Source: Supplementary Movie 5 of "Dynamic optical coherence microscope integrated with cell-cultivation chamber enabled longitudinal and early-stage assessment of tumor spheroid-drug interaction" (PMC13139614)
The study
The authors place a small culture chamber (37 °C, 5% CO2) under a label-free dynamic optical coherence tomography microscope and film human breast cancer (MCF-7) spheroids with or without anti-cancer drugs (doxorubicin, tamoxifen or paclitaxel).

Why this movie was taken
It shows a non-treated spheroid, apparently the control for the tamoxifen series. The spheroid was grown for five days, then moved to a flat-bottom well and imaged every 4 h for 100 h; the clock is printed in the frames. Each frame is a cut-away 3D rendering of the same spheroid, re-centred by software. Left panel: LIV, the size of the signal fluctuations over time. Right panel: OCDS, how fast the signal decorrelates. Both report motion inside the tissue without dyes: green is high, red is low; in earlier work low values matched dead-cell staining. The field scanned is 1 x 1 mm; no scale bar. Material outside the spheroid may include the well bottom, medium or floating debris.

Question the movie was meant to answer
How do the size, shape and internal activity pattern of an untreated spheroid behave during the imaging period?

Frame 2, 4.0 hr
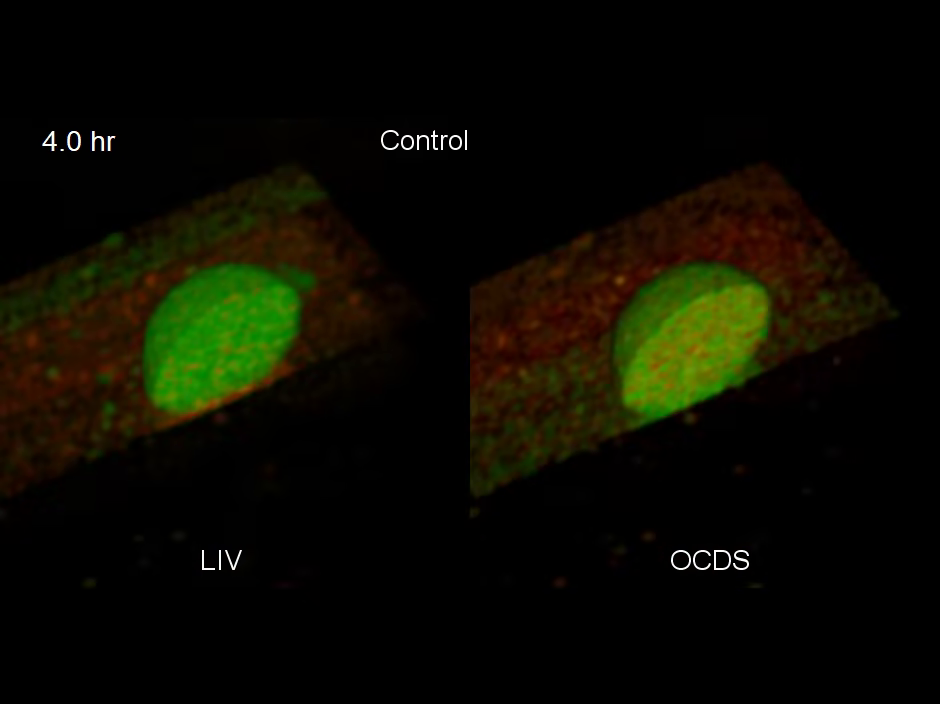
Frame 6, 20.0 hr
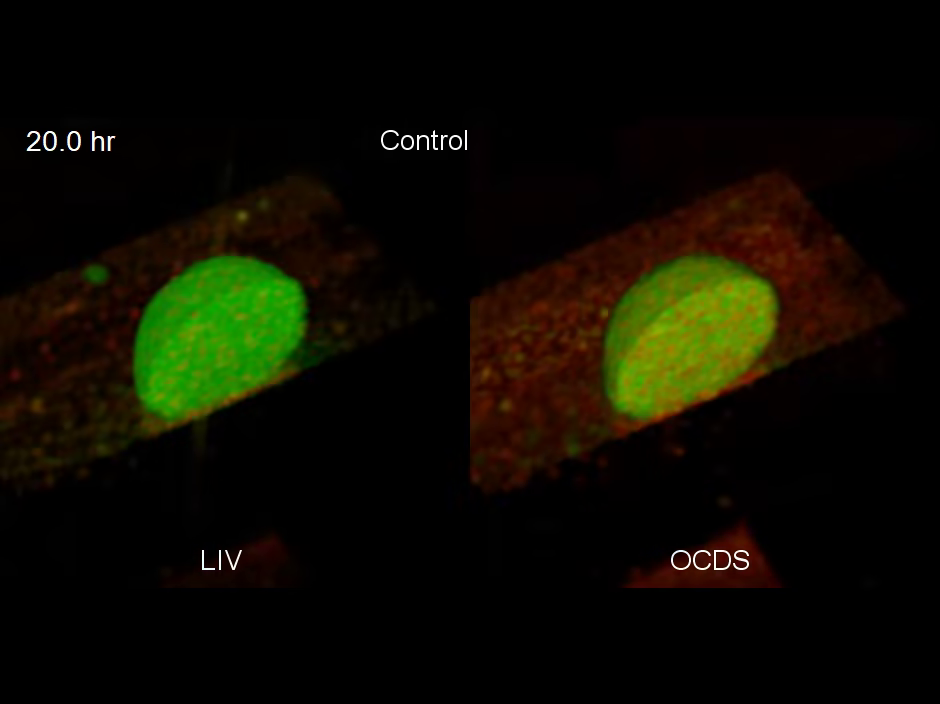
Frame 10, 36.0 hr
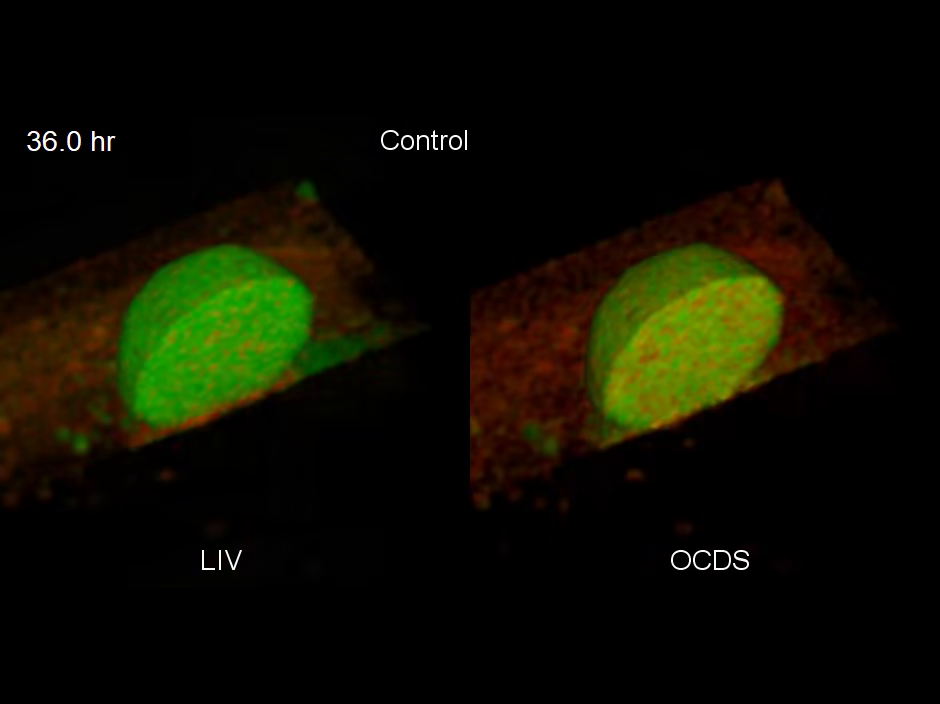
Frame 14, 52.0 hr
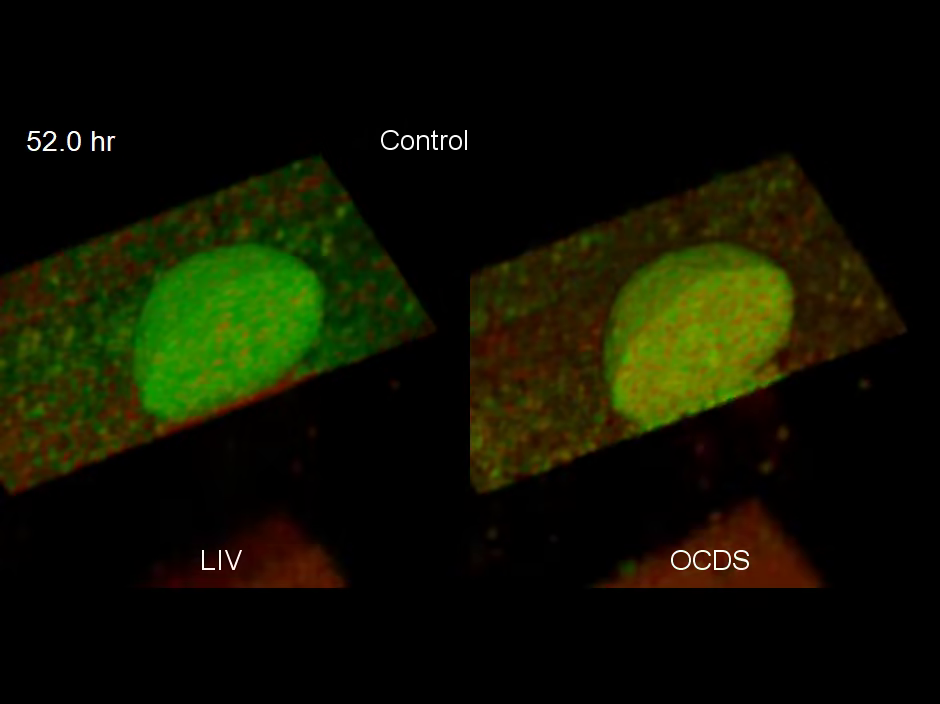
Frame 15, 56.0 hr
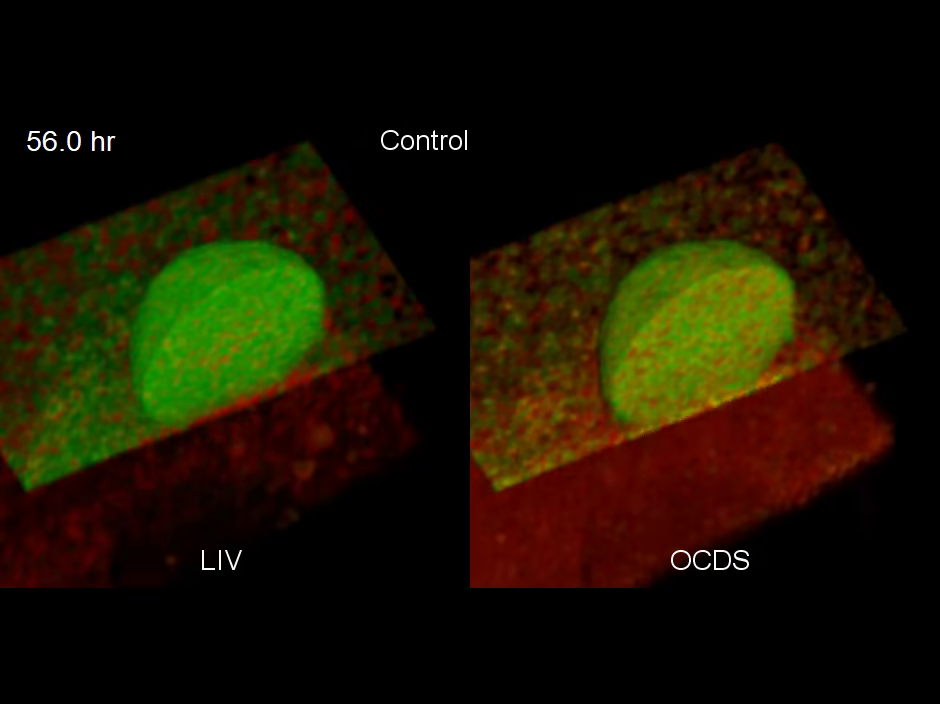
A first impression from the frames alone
Surrounding bodies shift together, as if the spheroid itself moves episodically across a fixed background. Frames: from 4 to 32 h the high-LIV satellite and at least two OCDS specks on the opposite side of the spheroid appear to follow nearly the same path. They make a small early step one way, then a steady displacement the other way, which reaches roughly 0.4-0.5 of a spheroid width by 32-36 h. At 40 h two specks with similar spacing appear partly displaced back. From 52 to 64 h a different pair is almost stationary relative to the spheroid. Inference: independent debris or crawling cells would not share a path, and rotation would move bodies on opposite sides in opposite directions, so a shared translation is simplest. Because the display is re-centred on the spheroid, the spheroid may be sliding, rolling or being nudged over a fixed field of particles. Bulk medium flow or registration error could mimic this. It revises the notes, which treated these bodies as separately drifting debris, and a moving spheroid would alter its contact with the floor and the tissue exposed by the cut. Matching by eye between 4 h frames is uncertain.

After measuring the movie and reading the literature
Untreated tumour spheroid shifts relative to its floor
In this re-centred movie the speckled floor layer and nearby debris shift together relative to the tumour spheroid in 10 of 10 frame-to-frame steps between 4 and 44 hours, so spheroid and floor layer move past each other, though which one moves, and why, cannot be told from the movie.

What cannot be tested comes first: there are no raw volumes or probe coordinates, so the movies show relative motion only, not whether the spheroid or the floor layer moved, nor what moved it.

Between 4 and 36 h, an untreated breast-cancer spheroid and the speckled layer it rests on shift relative to each other by roughly 130-170 um, nearly half a spheroid width, then partly return by 40 h. The first reader suspected this from a few bodies matched by eye. The satellite behind the spheroid and two specks on the opposite side do follow the same path from frame 2 to 9. More convincingly, the floor texture and, separately, the specks below the cut edge give vectors within 7 px of each other in 10 of 10 steps from frame 2 to 12, including the return at 40 h, (32,2) against (33,0). Eight of the ten exceed 20 um. From 52 to 64 h, 3 of 3 steps are nearly still. After 68 h the two regions often disagree, and I make no claim there.

A centring error moves spheroid and floor together, so it cannot create this. Opposite sides moving alike argues against a turn about the vertical, and growth is too small and not sideways.

Repeats are uneven. Two of five other movies show it clearly: 14 of 20 and 16 of 18 accepted steps above 20 um in movies 6 and 9. Movies 7 and 1 show smaller shifts (9 of 20, 8 of 22), and their 48 h control matches too often (5 and 11 of 14) to separate signal from a fixed pattern. Movie 13, one well at 30 min, shifts only in the first 10 h and then stays put.

The likeliest reading is a loosely resting spheroid sliding or rolling on a flat bottom. Against it, in movie 13 the field outline appears to follow the spheroid although the beam was stationary, which leaves a gliding debris layer possible. Probe repositioning between wells is a candidate disturbance, but the early shift in movie 13 happened without it.

The Methods say spheroids remain almost stationary; I found no displacement reported in the passages and figures opened. Figs 2 and 8 and most supplementary images were not viewed. The nearest opened paper finds displaced spheroids in 9 of 12 matrix-culture wells. What is left as new is a free spheroid measured against its floor: another case of a familiar nuisance, with no effect on the paper's volume or activity values tested.

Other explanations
1. A loose sheet of debris or cells on the floor glides past a fixed spheroid (about 25%). For: Study-2 outline; floor texture may be debris rather than plastic. Against: the texture keeps its pattern from frame to frame on both sides examined and steps reverse. Not excluded.
2. Centring/registration error (<3%): positions are relative to the spheroid within one volume.
3. Growth lowering the floor (minor contributor): about 17 px by 36 h, vertical on screen; the motion is mainly along the cut direction and reverses at 40 h.
4. Rotation about the vertical (<3%): opposite sides move alike.
5. Independent crawling cells or debris (<3%): checks.
6. Plate jolts shared between wells: main vs movie 7 r 0.61/0.44 (n=13) hints at it; main vs movie 6 r -0.02/-0.17, vs movie 1 0.04/0.08, vs movie 9 -0.09/-0.13, movie 6 vs 7 -0.13/-0.30 do not. One of five pairs, so weak.

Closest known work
Nearest opened: PMC12859480 (by keyword): spheroids in collagen; in 9 of 12 wells at least one spheroid was displaced between imaging times, attributed to technical artefacts such as medium change, mechanical disruption or matrix detachment. Same: spheroids change place in longitudinal imaging. Left as new: a free spheroid on a flat floor, measured against the floor layer every 4 h, in movies whose authors call spheroids almost stationary.
PMC11355451 (abstract only): stage drift in multi-sample microscopy; an imaging offset, not motion over the floor.
PMC5122899 (opened by keyword): spheroids set in Matrigel; no free-spheroid drift in passages shown.
PMC10858208 (opened by keyword; same group): no match for drift, stationary or flat-bottom. PMC10505213: abstract only, not opened.

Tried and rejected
Field outline as plate reference: rightmost point x = 896-908 in all listed frames except frame 5 (848, dim), but in Study-2 it also follows the spheroid, so it may be only the render box. Automatic single-speck detection was swamped by the OCDS label. A first cross-well run returned nothing and was redone. Low or ambiguous matches after 68 h are not relied on. In movie 13 the spheroid itself also shifts on screen in the first 10 h (by eye), so its screen vector is not a clean spheroid-relative one. Rolling not tested: I judged internal texture not to persist over 4 h, without measuring it.

